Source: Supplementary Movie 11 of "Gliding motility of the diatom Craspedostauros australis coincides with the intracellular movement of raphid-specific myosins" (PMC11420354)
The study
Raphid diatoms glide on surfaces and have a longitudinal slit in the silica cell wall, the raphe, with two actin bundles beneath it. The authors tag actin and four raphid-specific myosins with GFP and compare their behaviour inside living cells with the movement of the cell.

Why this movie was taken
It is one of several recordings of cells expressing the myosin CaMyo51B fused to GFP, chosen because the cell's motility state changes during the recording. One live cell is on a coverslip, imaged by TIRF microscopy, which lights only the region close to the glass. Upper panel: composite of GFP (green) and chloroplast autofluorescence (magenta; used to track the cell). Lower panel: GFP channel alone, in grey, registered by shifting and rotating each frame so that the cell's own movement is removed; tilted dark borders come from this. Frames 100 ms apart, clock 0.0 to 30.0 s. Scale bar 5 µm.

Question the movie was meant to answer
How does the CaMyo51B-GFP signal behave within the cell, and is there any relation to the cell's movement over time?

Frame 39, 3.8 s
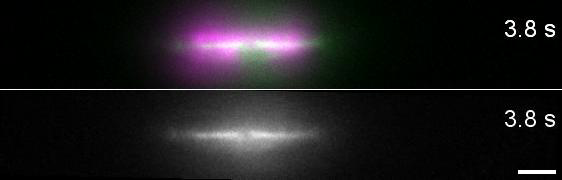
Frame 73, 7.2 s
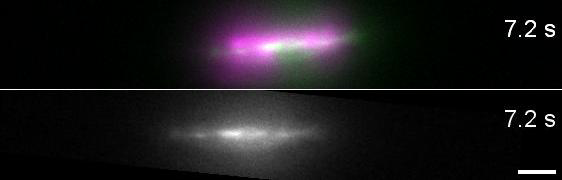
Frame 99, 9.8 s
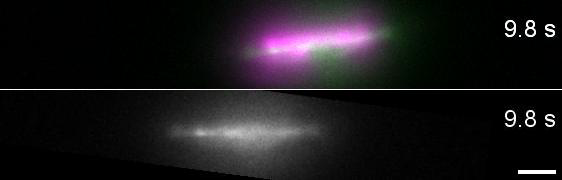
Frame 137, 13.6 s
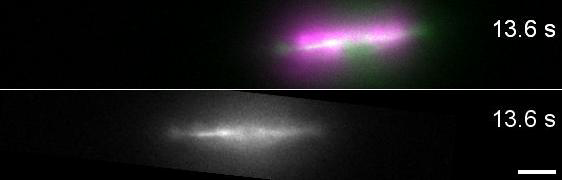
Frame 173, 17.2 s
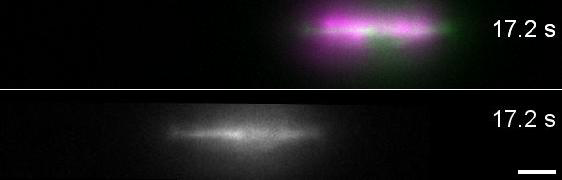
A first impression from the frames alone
CaMyo51B pools move rearward in both arms during gliding, and no sliding is seen once the cell halts. Seen: pools drift toward the node in the leading arm and away from it in the trailing arm while the cell advances. After about 21.5 s the cell is stationary and no band slides for over 8 s. Inference: transport is tied to motility state, and its direction is that expected of a motor pulling glass-anchored mucilage. Only one direction and one lasting stop are sampled, and CaMyo51B could be a passenger.

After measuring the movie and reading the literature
Diatom myosin slides backward mainly while cells glide
In this gliding diatom, bright pools of one fluorescent myosin slide toward the rear while the cell moves and fade to no detectable directed sliding within about three seconds of the stop, which the source paper already reports, although its published speed curve for this movie seems to be plotted about 4.5 seconds too early.

The test that would show cause, removing or disabling CaMyo51B, exists neither here nor in the source paper. What follows is about coincidence of motion, in four CaMyo51B cells with one lasting stop.

Raphid diatoms are thought to glide because myosins run along actin beneath the raphe and drag glass-anchored mucilage backward. The first reader saw pools drift rearward in both arms and no sliding after the halt. The first part holds; the second holds with a qualification.

The cell advances 23.7 µm and stops at about 21.2 s. Band velocity on the raphe kymograph is rearward in 14 of 14 three-second windows in each arm. Across four CaMyo51B cells, 37 of 38 two-second moving windows oppose cell motion, and the direction flips in the reversal movie; stationary actin shows no bias. After 24 s no directional bias remains in the main movie, and artificial bands of 6-10% brightness would have been recovered.

Evidence against a strict on-off switch: the trailing arm keeps a rearward bias for about three seconds after the halt, and 4 of 9 slow or halted windows across the movies keep a ratio above 1.5, including one at rest before the start. One short moving window failed the shuffle test, so the measurement is not sharp. Fainter pools could be missed.

The source paper already reports rearward motion and abrupt halting, plots this movie in Fig. 5b and draws the same mechanical conclusion. Whether CaMyo51B pulls or rides along is untested.

Two details go further. The Fig. 5b speed curve halts near 17.1 s, whereas the clock, tracking and the paper's own montage put the halt after 20 s. With the published smoothing my trace fits the hand-digitised curve at a 4.5 s shift (r=0.996), against r=0.29 unshifted. The adjacent kymograph follows movie time. Most of that panel's apparent lag, attributed in the legend to mechanical compliance, is probably a plotting offset. This concerns one of three panels; the other two look aligned by eye, and the short residual drift could still reflect compliance.

Second, one pool stays nearly fixed to the glass from 13 to 21 s (slope -1.03). It could be motors clamped at an adhesion, by analogy with paused IFT trains, or a bright contact zone. It is a single case, not established in the other movies. A passive raphe marker or interference reflection imaging would decide.

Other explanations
1) Optical pattern fixed to the glass (TIRF fringe, or the point where raphe and glass are closest): would appear to move rearward at cell speed and stop with the cell. For: the 13-21 s pool is nearly fixed to the glass; the Methods admit interference stripes and z changes. Against: other bands outrun the cell; red signal on the raphe follows the pool poorly (correlation 0.23 at 12-21 s), though chloroplast signal is broad and insensitive, and the correlation rises to 0.55 at 8-12 s and 0.60 in the halt, when whole-cell brightness changes dominate. About 5% for all sliding, about 50% for the slow pool alone.
2) Registration error: tens of pixels of steady drift, and flat stationary actin. The actin cell does not move, so it tests the measurement more than registration of a moving cell. About 3%.
3) Bleaching or defocus hides sliding after the halt: 6-10% injected bands recovered. About 15% for faint pools.
4) 51B as passenger of 51C/D or vesicles: untested, about 45%.

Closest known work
PMC11420354 (source, opened) is the nearest: same movie, same result, same interpretation. Left as new: one pool nearly fixed to the glass, weak residual bias at rest, and the Fig. 5b time shift. PMC3679542 (opened, passages): in Chlamydomonas, IFT trains pause at surface adhesions and pull the cell; same logic, but dynein on microtubules. PMC13056149 (opened, passages): raphe-glass contact sites switch in the same diatom; cites the source for myosins running the same way in both arms; no myosin imaging in the passages read. PMC11962607 (abstract only): gliding and raphe morphology.

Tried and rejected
The first shear analysis gave NaNs, rewritten in a check. Peak-tracking of the fast streak locked onto a static feature; its speed was discarded. Peak-tracking after the halt jumped 12 px in 0.5 s and is not used; taken at face value it would count against a halt and against a glass-fixed pool. The preferred band/cell speed ratio scattered and neared the search limit for slow cells. The Movie 4 window at 22 s is unreliable (clock overlap, cell leaving the field). A shorter moving window (19.0-21.3 s) failed the shuffle test.

